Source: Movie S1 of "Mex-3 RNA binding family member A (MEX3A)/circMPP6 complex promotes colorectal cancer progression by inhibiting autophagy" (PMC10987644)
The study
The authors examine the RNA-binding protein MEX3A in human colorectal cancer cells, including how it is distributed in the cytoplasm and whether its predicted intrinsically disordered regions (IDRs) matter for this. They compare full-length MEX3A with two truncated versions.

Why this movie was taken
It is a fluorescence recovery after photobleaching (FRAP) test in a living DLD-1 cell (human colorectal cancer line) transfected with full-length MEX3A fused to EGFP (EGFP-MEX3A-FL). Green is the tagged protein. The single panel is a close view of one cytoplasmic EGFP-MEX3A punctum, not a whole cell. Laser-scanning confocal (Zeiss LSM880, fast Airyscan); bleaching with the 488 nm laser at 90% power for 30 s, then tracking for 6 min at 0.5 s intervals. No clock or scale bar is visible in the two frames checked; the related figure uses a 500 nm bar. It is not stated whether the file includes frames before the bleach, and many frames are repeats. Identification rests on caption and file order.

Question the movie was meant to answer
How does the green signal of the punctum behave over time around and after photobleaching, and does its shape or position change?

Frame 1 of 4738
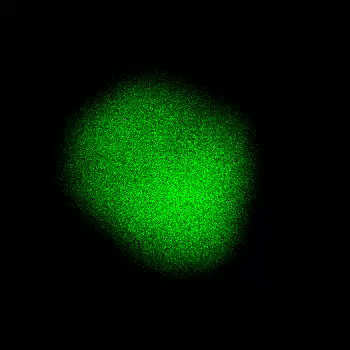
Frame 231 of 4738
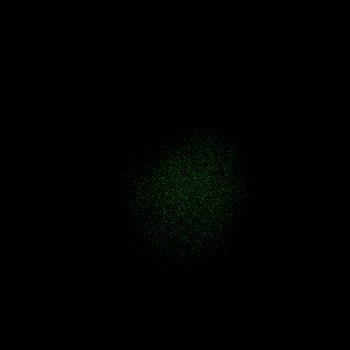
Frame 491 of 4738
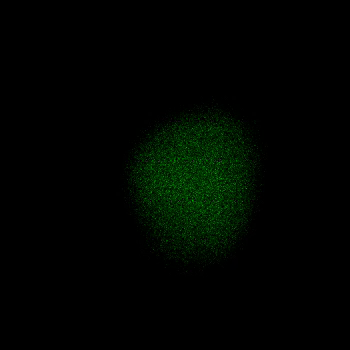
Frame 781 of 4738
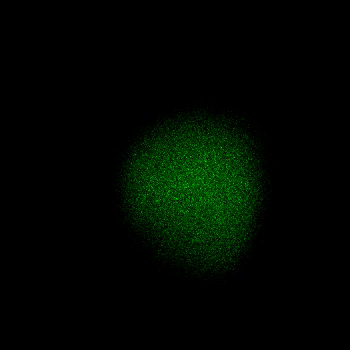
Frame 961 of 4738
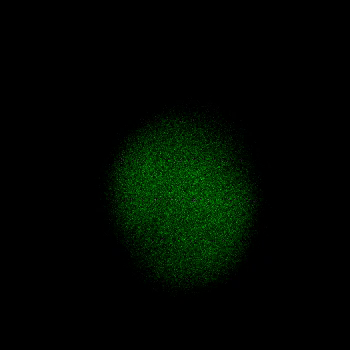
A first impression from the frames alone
The late dim lobe lies on the part of the original body that stayed dark early, so recovery may differ between two regions of one condensate. Seen: before bleaching the body extends well to the upper left. The first signal to return (frames 231 to 541) fills mainly the opposite part and leaves that flank dark. At frames 2433 to 3109 a clearly dimmer lobe occupies roughly the same flank, and by frames 3244 to 3301 it approaches the main body's brightness while total signal rises. The notes treat the dark flank and the lobe as separate events. Inference: they could be one sub-domain that exchanges MEX3A more slowly, for instance because it is richer in RNA or a different granule type docked to a faster one. The overall curve would then mix two local curves, which could help explain the fast and slow phases and the late rise. Alternatives are drift during the unseen 30 s bleach, a lobe tilting into focus, and dim margins falling below the display level. The lobe's fading and return favours tilting for at least part of the change.

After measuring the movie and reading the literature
Granule flank dims twice; slow exchange not shown
In one bleached protein granule, one flank is missing for about the first minute, catches up, and then dims and brightens again minutes later, an up-down-up course that slow protein exchange alone cannot give and that fits the granule moving or tilting through the imaging plane, though no depth recording exists to prove it.

No z-stack or unbleached reference exists, so whether focus or tilt caused these changes cannot be tested. Everything below concerns one granule, roughly 0.7-0.9 um across by my reading of the figure scale bar.

The first reader saw that the flank left dark early is where a dim lobe later appears, and proposed one slowly exchanging sub-domain. The observation is right: in fixed pixels the lobe lies entirely inside the early dark flank, and those pixels stay near 5-11% of their starting level from about 45 to 190 s before climbing to 37% at 287 s, while the main body holds near 40%. Display offset does not explain it.

The body moves, however. From about 75 s it lies 25-40 px to the far side, leaving the old flank position partly empty. To remove this without assuming anything about the flank, I aligned each frame using only the opposite part of the body; synthetic slow flanks were read back correctly (0.11-0.61 for 0.1-0.6). In that frame the flank is nearly absent to 22 s, 0.27 of the main body at 58 s, 0.85-0.95 at 75 s, and 0.85-1.09 from 95 to 155 s. It then falls to 0.62 at 227 s and returns to about 1.1 by 256 s.

Two conclusions follow. First, slow exchange does not explain the late lobe: a region that has caught up does not lose a third of its signal and regain it in 30 s. The body's peak also dips 12% and recovers, and total signal dips then steps up 17%. Movement, tilt or focus fits best, by inference; a neighbouring granule entering or fusing is the main rival. Second, the early deficit is real in the body's own frame and is not lateral drift. My first alignment understated it. It may be a different focal section after the 30 s bleach or a genuine delay; the movie cannot tell. The same flank is involved both times, which partly keeps the reader's location link.

Other movies: a late lobe appears in 0 of 4 measurable ones, which also speaks against movement alone always making one. Early one-sided loss is clear in 3 of 4, with different sides dark, one mainly displacement. S6 was too dim.

Fig. 2f shows only whole-punctum recovery with no panel in the lobe period; Fig. S3b could not be opened. Uneven recovery within foci is known for 53BP1. What remains is a caution that fixed-region recovery here mixes exchange with motion, and one unexplained minute on one flank.

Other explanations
1. One fixed slow-exchange sub-domain behind both events: about 5%. For: complete overlap in fixed pixels; flank low for about 58 s after flank-blind alignment; same flank dims again. Against: parity for about 80 s in between; abrupt late course; peak of the whole body also dips.

2. Genuine regional delay limited to the first minute, with the late lobe a separate motion event: about 10% for the delay. For: a check values above; far edge unmoved. Against: about the outline centroid, all eight sectors are low before 25 s (0.14-0.36) and the lowest is lower right, not upper left, so a smaller section is equally possible; a smaller early body also occurs in S3 and S5 (area 0.51, 0.46).

3. A second touching granule or lobe that leaves and re-enters the plane or fuses at 235-255 s: about 15%. For: step in total; the left outline stays while the main body moves right. Against: no boundary seen before bleaching. It does not require different exchange rates.

4. Lateral drift alone: rejected to about 58 s, accepted as the main cause of fixed-pixel darkness from about 75 s.

5. Display black level or compression: rejected as main cause above about 2 grey levels; possible in the first few seconds.

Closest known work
Nearest: PMC12461648 (opened), super-resolution FRAP of 53BP1-EGFP foci. Same: irregular, shape-changing sub-micron foci recover unevenly and are read as sub-compartments. Differs: nuclear 53BP1, z-slices, about 60 nm resolution, several foci; here a single plane and one granule, and the flank goes up, down and up. Its unprocessed movie showed even recovery. Left as new: at most an unexplained one-minute delay on one flank of one MEX3A granule.
PMC9758202 (opened): full, partial and half-FRAP; whole-droplet FRAP reports exchange across the interface.
PMC10978804 (opened): P-body and stress-granule docking, relevant to the touching-granule rival; no regional MEX3A recovery.
PMC5014549 (opened): stable cores and dynamic shell in stress granules, FRAP per granule.
PMC13645380 (opened): exchange limits, cites heterogeneous mobility inside condensates.
The MEX3A FRAP search returned only the source paper for MEX3A.

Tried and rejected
Fixed-pixel regional curves alone: the body moves. Whole-outline translation: softens a real deficit, as its control shows (0.1 read as 0.22); I first relied on it and it understated both the early delay and the late dip, so it was replaced by flank-blind alignment. Free rotation: angle unstable on a rounded body. Sector analysis about the centroid: the centroid moves if a flank is missing; kept only as evidence for a smaller body. Black-level clipping: not supported. RNA-rich domain as a general cause: a smaller early body also occurs in S3, an IDRs-only construct lacking the KH RNA-binding domains, but S4, the same construct, is mainly displaced, so this is weak evidence.

